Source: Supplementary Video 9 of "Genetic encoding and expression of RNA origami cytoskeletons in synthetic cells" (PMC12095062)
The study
The authors build synthetic cells from giant unilamellar lipid vesicles (GUVs) loaded with a DNA template, T7 RNA polymerase and α-haemolysin pores. Nucleotides (rNTPs) supplied from outside can enter through the pores and fuel transcription of RNA origami tiles designed to assemble into nanotubes, as a mimic of a cytoskeleton. No living cells are present.

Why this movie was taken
It belongs to the tests of membrane-binding RNA. The tile carries a biotin aptamer, meant to bind biotinylated lipids in the GUV membrane, and an iSpinach aptamer, which makes the dye DFHBI-1T fluoresce. GUVs were kept with rNTPs for 6 h at 37 °C before filming. Confocal time-lapse, three panels of the same field: left, grey, apparently transmitted light (not labelled); middle, blue, membrane dye DiD; right, orange, RNA (iSpinach/DFHBI-1T). Two GUVs are in view, one at the top and one at the bottom. Encapsulation varies between GUVs. 36 frames; the printed clock runs from 00:00 to 02:10 min:s, about 3.7 s per frame if evenly spaced. Scale bar 10 µm.

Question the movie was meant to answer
What shape does each GUV have, where is RNA signal found relative to its membrane, and does either change during the recording?

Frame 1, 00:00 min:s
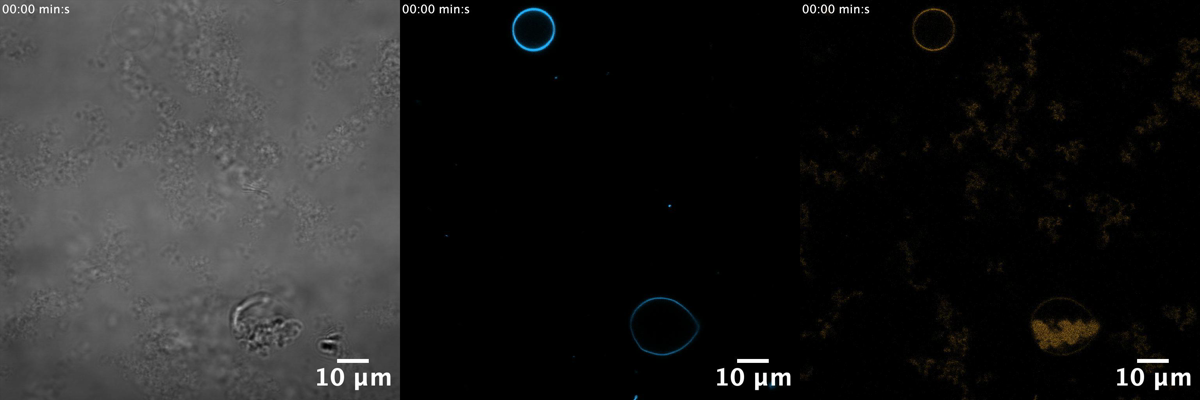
These synthetic cells are lipid vesicles carrying a DNA template and T7 RNA polymerase. Nucleotides enter through α-haemolysin pores, the polymerase transcribes RNA, and each strand should fold into an origami tile that joins others into nanotubes. The iSpinach aptamer lights up DFHBI-1T, reporting folded RNA, while the biotin aptamer should tether tiles to biotinylated lipids. The test is whether RNA assembled this way can hold onto a membrane and bend it, as a cortex does in a cell.

After six hours of feeding, the two vesicles are in different states. The upper one, about 13 µm across, is a smooth circle in section, as expected of a membrane under even tension; its lumen lacks visible RNA clumps, and a thin iSpinach ring follows the DiD contour. The lower one, about 21 µm long, holds a dense, lumpy RNA mass in one half, and its membrane is drawn to a blunt point where the mass reaches it. RNA bound to the membrane is probably holding this shape, but one frame cannot show force. The faint rings could be tethered RNA, dye in the lipid or DiD bleed-through, since the ring is stronger where DiD is stronger. RNA clumps also lie outside, perhaps from burst vesicles or unencapsulated template and polymerase.

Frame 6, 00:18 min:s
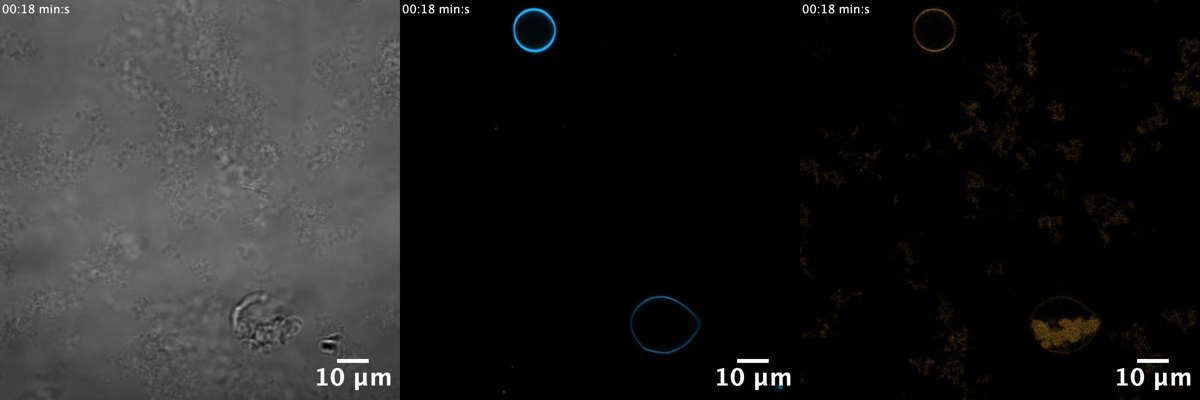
The lower synthetic cell turns slightly without changing shape, and that is informative. Over these 18 seconds its blunt point swings about 1.5 µm toward the side where the upper vesicle lies, a rotation of roughly 4°, and the RNA mass turns with it, its lumps in nearly the same arrangement. A fluid membrane bends easily, and an unsupported corner in a vesicle this size should relax within seconds. Here the corner persists and travels with the RNA, as expected if a solid or gel-like network assembled earlier supports the membrane from inside. Firm adhesion of the point itself to the glass or to outside material would hinder such a swing, though looser attachment elsewhere remains possible.

The upper vesicle stays round and jiggles by about half a micrometre per frame, probably from thermal motion. Its faint iSpinach ring is unchanged, so its origin remains open. DiD-positive specks appear and vanish between frames, probably small lipid particles diffusing through the focal plane. In transmitted light, blurred bodies drift past along a common heading while the outside RNA clumps keep their places, so slow flow probably carries material at another height over clumps that are settled on the glass or linked together.

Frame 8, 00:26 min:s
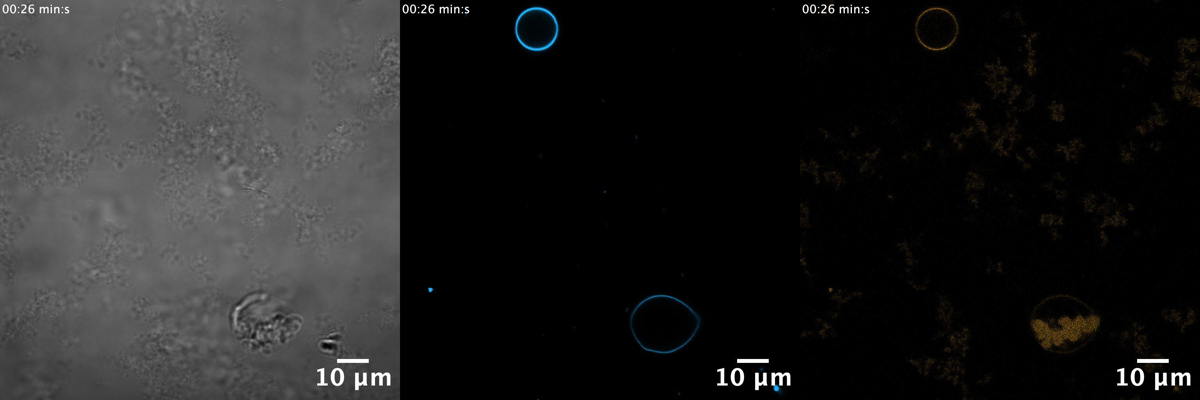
Neither synthetic cell changes shape over these eight seconds, and the RNA keeps its arrangement as the lower vesicle turns by perhaps 2° more. Its RNA mass spans the lumen like a strut. It meets the membrane at the blunt point and along the opposite side as far as a second, weaker corner, while a gap of up to about 4 µm separates it from the membrane along the lower flank between them. The membrane runs nearly straight along both flanks leading to the point, as it would if drawn over the end of something stiff, and the vesicle is longest along the strut. Both corners therefore lie where RNA touches, which favours local support by the scaffold, although adhesion to outside material is still possible. The upper vesicle moves by about 0.8 µm and stays round, while the lower one's centre barely moves and may be resting on the glass.

A bright DiD-positive particle that has just come into focus also gives a spot in the RNA channel, in roughly the same proportion to DiD as both vesicles' rings. The rings also fade together with DiD at two opposite sides of each vesicle, probably because polarised light excites membrane dye unevenly, as the related dye DiI shows in vesicles (PMC7881160). Bleed-through or dye held in lipid is therefore the likelier source of the rings, which cannot by themselves show aptamer binding.

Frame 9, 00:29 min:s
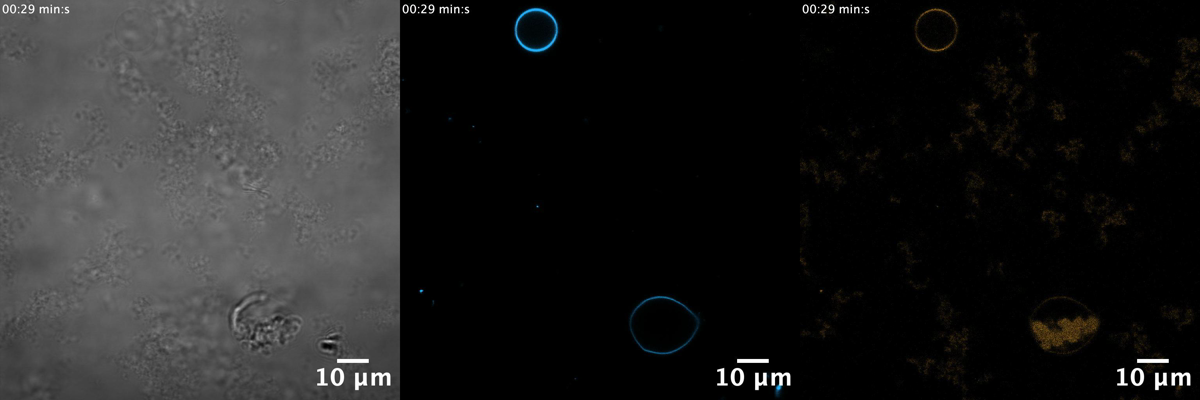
Neither synthetic cell changes shape over these three to four seconds. The lower vesicle keeps its blunt point, its straighter flank and the arrangement of its RNA lumps, so its scaffold, formed before filming, shows no sign of growing, flowing or letting go. Any shift of either vesicle is only a few tenths of a micrometre, too small to show whether the lower one is stuck to the glass.

The outside RNA clumps also keep their branched outlines and places, while the bright DiD-positive particle moves about 3 µm and dims. That distance is plausible for free diffusion of a submicrometre lipid particle, so the fluid is not gelled there and the clumps are probably settled or linked together. The particle's spot in the RNA channel moves and fades with it, confirming that both signals come from one object. Carried RNA, dye in the lipid and bleed-through would all do this, so the upper vesicle's faint ring remains ambiguous.

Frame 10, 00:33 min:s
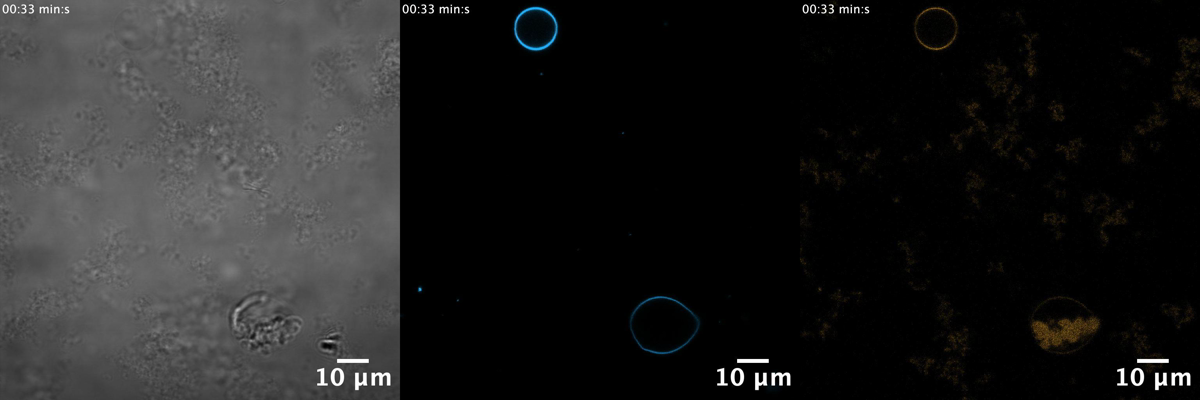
Neither synthetic cell remodels in these four seconds. The lower vesicle keeps its blunt point, and the RNA mass still reaches it with its lumps in nearly the same arrangement, so the internal network still behaves as a solid on this timescale. The upper vesicle stays round while shifting by about half a micrometre, consistent with an evenly tensed membrane moved by thermal agitation.

Outside, the granular aggregates keep their outlines in transmitted light, and at least some coincide with iSpinach-positive clumps. A thin, needle-like bundle among them also holds its place and angle. Its composition is unknown, but its stillness fits material that is settled or linked together. The DiD-positive particle near the edge of the field moves less than 1 µm this time, after about 3 µm before. Such uneven steps suit random diffusion within the focal plane. Blurred bodies at another height nevertheless keep drifting on a common heading, one by about 7 µm, so the fluid there is probably flowing. Nothing here settles whether the upper vesicle's iSpinach ring includes tethered RNA.

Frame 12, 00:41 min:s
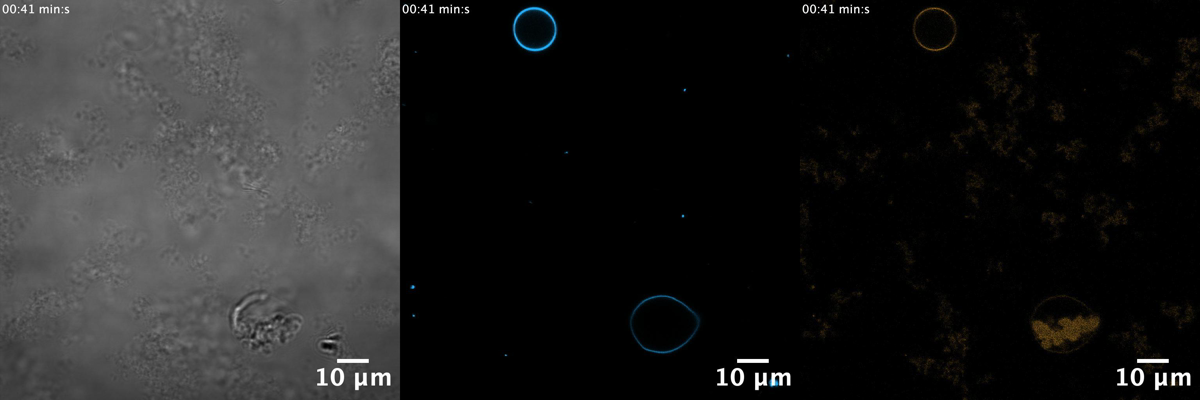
Neither synthetic cell remodels in these eight seconds, but the surroundings offer a clue to what is anchored. Blurred bodies out of focus, probably vesicles or aggregates at another height, keep travelling on nearly the same heading in transmitted light, one by roughly 17 µm and another by about 11 µm. Shared direction over successive steps means slow flow probably carries them at that height, at about 1.5 to 2.5 µm per second.

The RNA clumps and the needle-like bundle do not follow, so they are probably held at or near the glass. The lower vesicle's centre does not follow either, though the vesicle has been free enough to turn by a few degrees. Even the upper vesicle only jiggles back and forth by about half a micrometre, so it may be sheltered or loosely attached rather than fully free. The lower vesicle keeps its point and RNA lumps; internal support still fits best, with loose adhesion as a rival or extra support. More DiD-positive particles enter focus, some with faint RNA-channel spots, so lipid by itself may account for the upper vesicle's ring.

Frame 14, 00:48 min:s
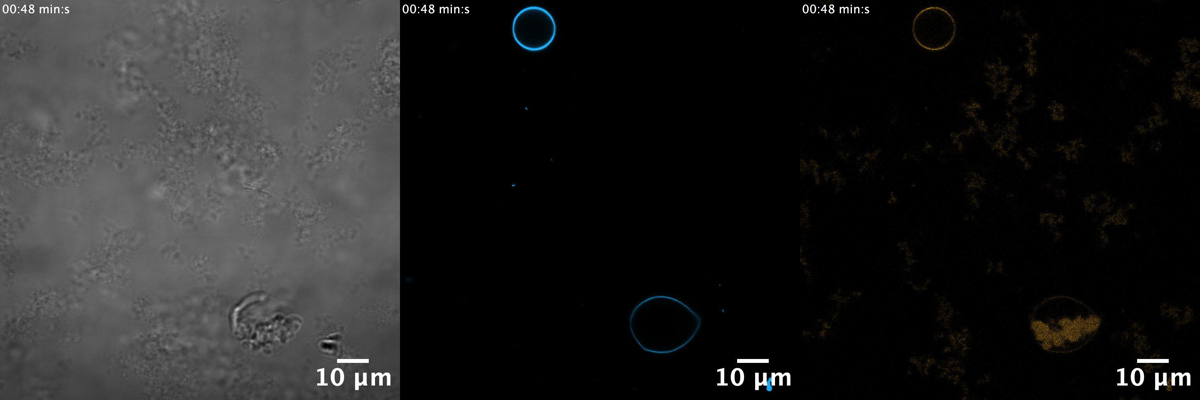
Neither synthetic cell remodels in these seven seconds, while the fluid around them is plainly moving. Two blurred bodies at another height, probably vesicles or aggregates, drift along nearly parallel paths, one by about 16 µm and the other by about 10 µm. Independent diffusion would not readily give matched headings, so this strengthens the case for flow at that height. A small ring-shaped particle steps roughly 5 µm the opposite way before it is lost, which could be diffusion or a return current at a different depth.

The outside RNA clumps and the needle-like bundle do not follow, so they are probably held at the glass. The lower vesicle also stays put: its point shifts by no more than about half a micrometre and returns, and the RNA mass keeps its lumps against the membrane. Steady support by that scaffold still fits, with adhesion as the rival. The upper vesicle stays round and nearly stationary, with its faint iSpinach ring unchanged.

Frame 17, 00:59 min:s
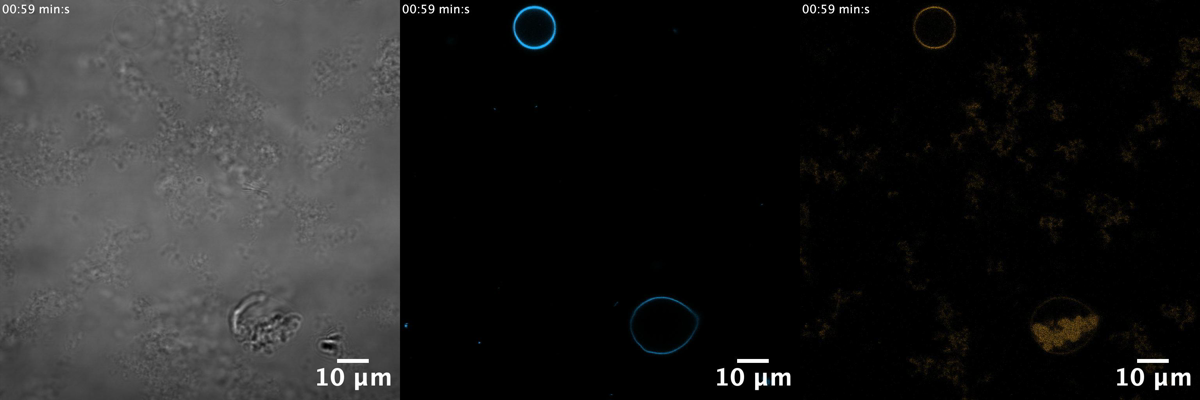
The lower synthetic cell turns as one body during these 11 seconds. Its blunt point swings by almost 1 µm, a rotation of about 5° that brings the total since the start to roughly 10°, and the RNA mass rotates through the same angle with its lumps in the same arrangement. The corner has now kept its shape for about a minute while changing direction, always with the same RNA behind it. That fits a solid network coupled to the membrane better than an outside anchor pulling at the point, which should have kept the corner fixed. The vesicle's centre moves only a few tenths of a micrometre, so loose contact with the glass may still hold it in place. Thermal agitation could turn a body this size by about this much. The RNA mass does not visibly grow, so any continuing transcription is too slow to show here.

In the surroundings, a small ring-shaped particle near the needle-like bundle steps about 5 µm and then about 4 µm in a clearly different direction. If it is one object, this suits diffusion more than steady flow at its depth. The bundle and outside RNA clumps stay put. Brighter DiD-positive particles again have faint RNA-channel counterparts, as a lipid-linked source would give.

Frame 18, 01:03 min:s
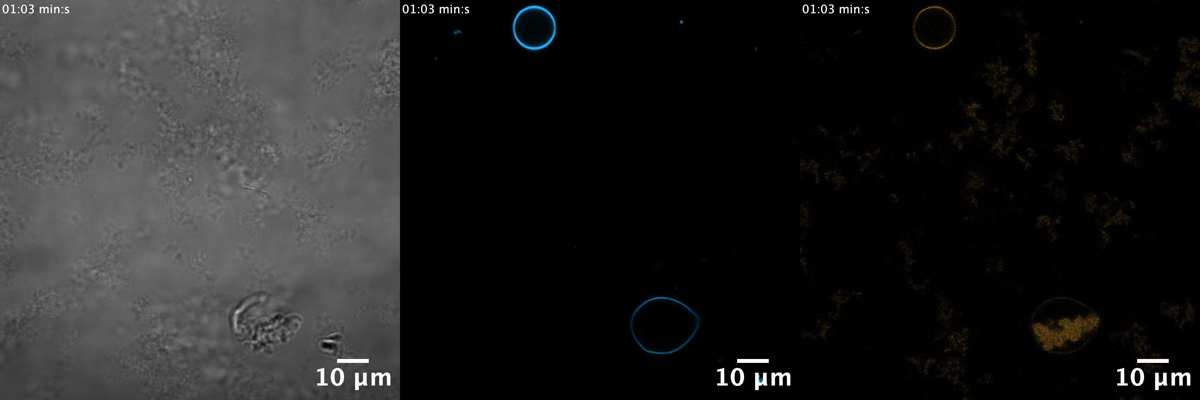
Neither synthetic cell remodels in these four seconds. The lower vesicle keeps its blunt point and its RNA lumps stay packed against the membrane, so its network still behaves as a solid, with outside adhesion as the rival support. The upper vesicle stays round, with a faint iSpinach ring and no RNA clumps in its lumen.

The small ring-shaped particle beside the outside aggregates moves about 3 µm, and its centre switches from dark to bright in transmitted light, so it has probably also changed height. Its steps of roughly 5, 4 and now 3 µm differ in size, which still suits diffusion in open fluid, while the neighbouring needle-like bundle and RNA clumps stay fixed. A DiD-positive particle newly in focus near the upper vesicle looks like a broken streak, probably because it moved while being scanned, so it is not evidence of a lipid tubule.

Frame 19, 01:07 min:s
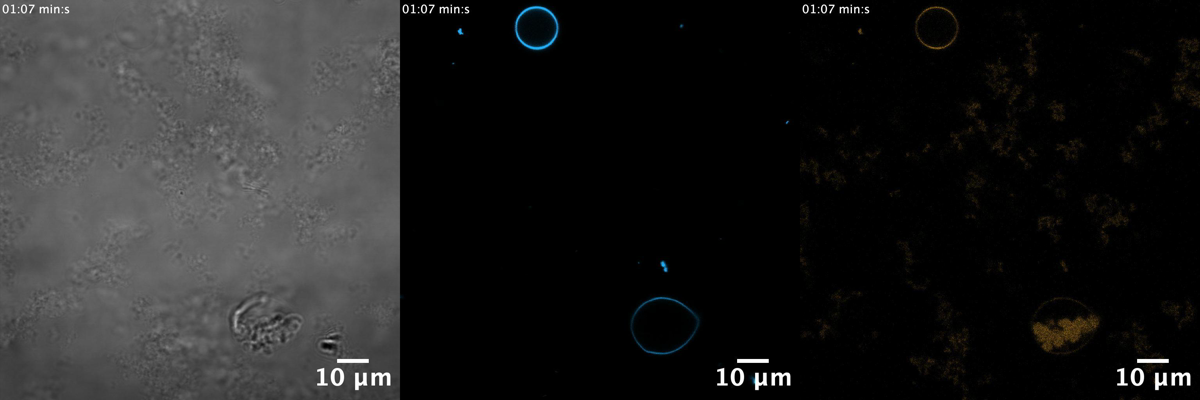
Neither synthetic cell remodels in these four seconds. The lower vesicle keeps its blunt point, with the same RNA lumps pressed against the membrane, still consistent with a solid internal scaffold or with outside adhesion. The upper vesicle stays round while shifting by about 0.7 µm.

A lipid particle has come into focus just above the lower vesicle. It is brighter in DiD than that vesicle's membrane, yet gives only a faint RNA-channel spot. The RNA mass shows the reverse, with strong iSpinach signal and no matching DiD, as do the outside clumps. These are therefore probably real RNA assemblies rather than stained membrane debris, whereas the faint signals that track lipid, including the upper vesicle's ring, remain ambiguous.

Beside the fixed needle-like bundle, what is probably the same small ring-shaped particle moves about 5 µm and its centre turns dark again, suggesting another change in height. Diffusion still fits, perhaps with some local flow.

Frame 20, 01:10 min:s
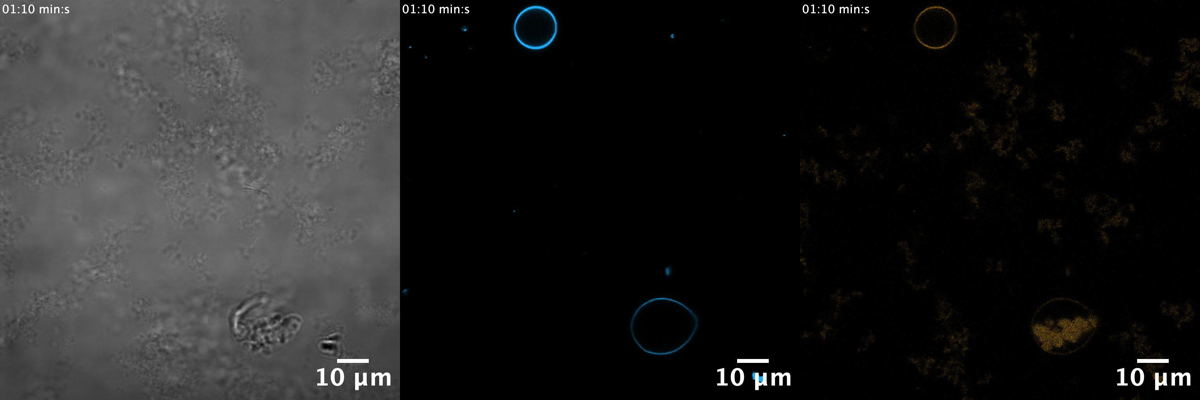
Neither synthetic cell clearly remodels in these three to four seconds. The lower vesicle stays near the far end of its turn, about 10° from where it began. Its point looks slightly blunter, drawing back by about 0.3 µm, and the RNA behind it dims by about a fifth, while the lumps elsewhere keep their packing. Since membrane and RNA change together there, the tip has probably tilted a little out of the focal plane rather than relaxed. The two therefore still behave as one coupled body, although outside adhesion could add support. The upper vesicle stays round, with its faint iSpinach ring unchanged.

The lipid particles near the vesicles move about 1 to 4 µm in different directions, if they are the same ones as before. That suits independent diffusion at this focal height rather than a strong shared current, so the parallel drift seen earlier probably lies at another depth. The particle above the lower vesicle dims in DiD as it moves and its faint RNA-channel spot moves with it. The dark-centred particle near the needle-like bundle shifts about 2 µm and fades, probably leaving focus, while the bundle and RNA clumps stay fixed.

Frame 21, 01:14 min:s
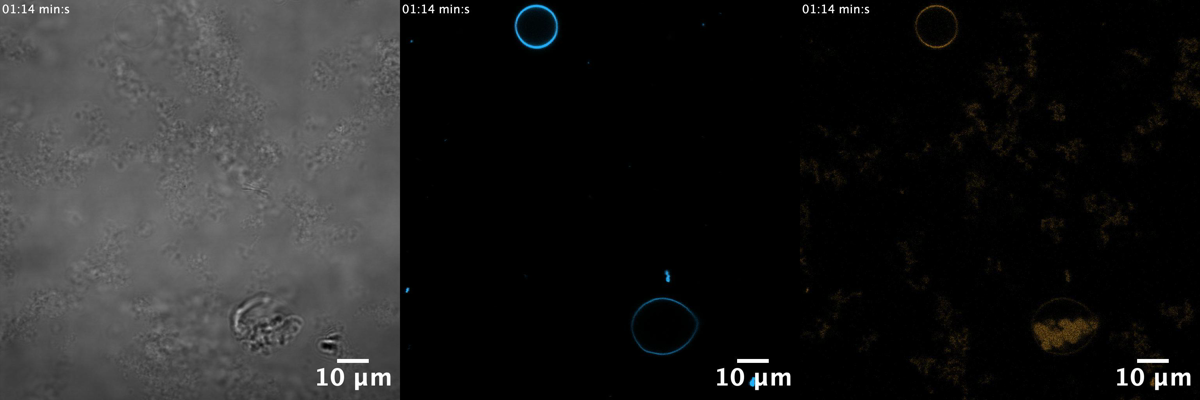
The lower synthetic cell begins to turn back. Its point moves about 0.7 µm toward its earlier direction, a rotation of roughly 3°, and the RNA mass follows with the same lumps. The RNA at the point remains dimmer than before, so the tip is probably still tilted a little out of the focal plane. A turn that reverses suits thermal rocking of a body with a solid network inside better than a steady pull, with loose outside adhesion as a possible extra support. The upper vesicle stays round and shifts by less than about half a micrometre, its faint iSpinach ring unchanged.

The lipid particle above the lower vesicle moves roughly 2 µm toward it without touching and brightens in DiD, so it has probably drifted back toward the focal plane. It looks like a broken streak, most likely because it jiggled while being scanned, and its faint RNA-channel spot follows it as before.

In transmitted light, one blurred body switches from dark to bright at nearly the same place, suggesting a change in height with little sideways travel, while others keep drifting on the earlier heading. Flow probably differs in speed between heights, while the needle-like bundle and RNA clumps remain fixed.

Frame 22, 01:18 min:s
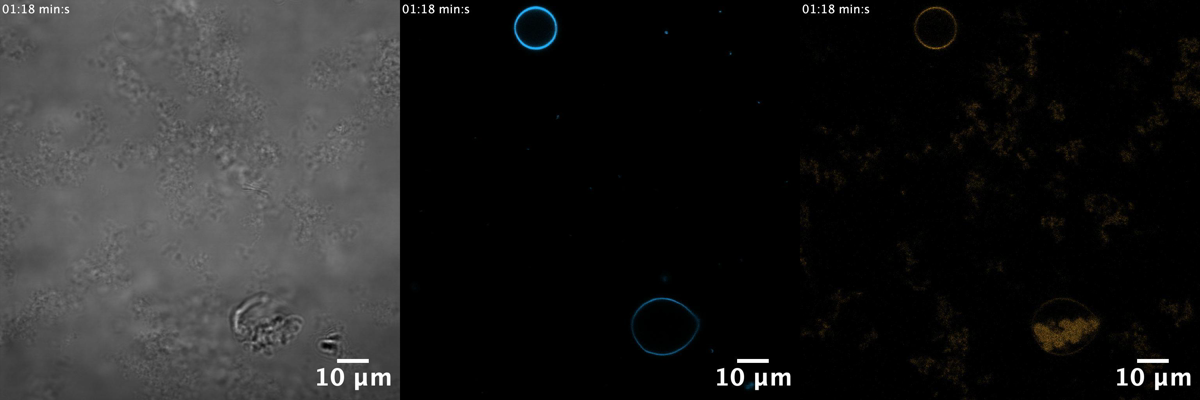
Neither synthetic cell remodels in these four seconds. The lower vesicle keeps its blunt point, and the RNA mass keeps its lumps up to the membrane there. Those lumps also stand out strongly in transmitted light, far more than the granular RNA clumps outside. The RNA inside is therefore probably packed more densely or piled more thickly, as might happen if transcripts too large to leave through the pores accumulate in a closed lumen. Such a dense mass could plausibly support the membrane, though outside adhesion remains possible. The upper vesicle stays round, shifting by about half a micrometre.

The lipid particle above the lower vesicle fades sharply in DiD with little sideways movement, so it has probably left focus by moving up or down, without visibly joining the membrane. Its RNA-channel spot also fades, as expected whichever source is responsible.

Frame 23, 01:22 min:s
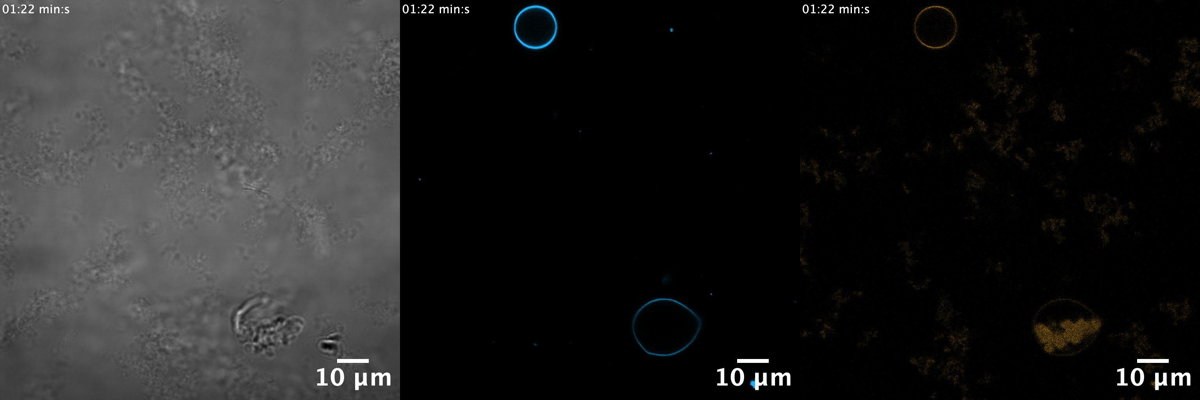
Neither synthetic cell remodels in these four seconds. The membrane of the lower vesicle, its blunt point and the RNA mass inside shift together by less than half a micrometre, while the needle-like bundle and granular RNA clumps outside stay in place. So small a step is within earlier jitter, but it suggests the vesicle is not rigidly joined to that fixed material. Loose adhesion to the glass could still help hold its shape, alongside support from the RNA network. The upper vesicle stays round, with its iSpinach ring unchanged.

In transmitted light, two pale, blurred bodies at another height seem to have moved about 10 µm and 6 µm on nearly parallel paths, if they are the same ones as before. This again suits slow flow there. The lipid particle above the lower vesicle stays dim in DiD, so it is probably still out of focus and has not visibly joined the membrane.

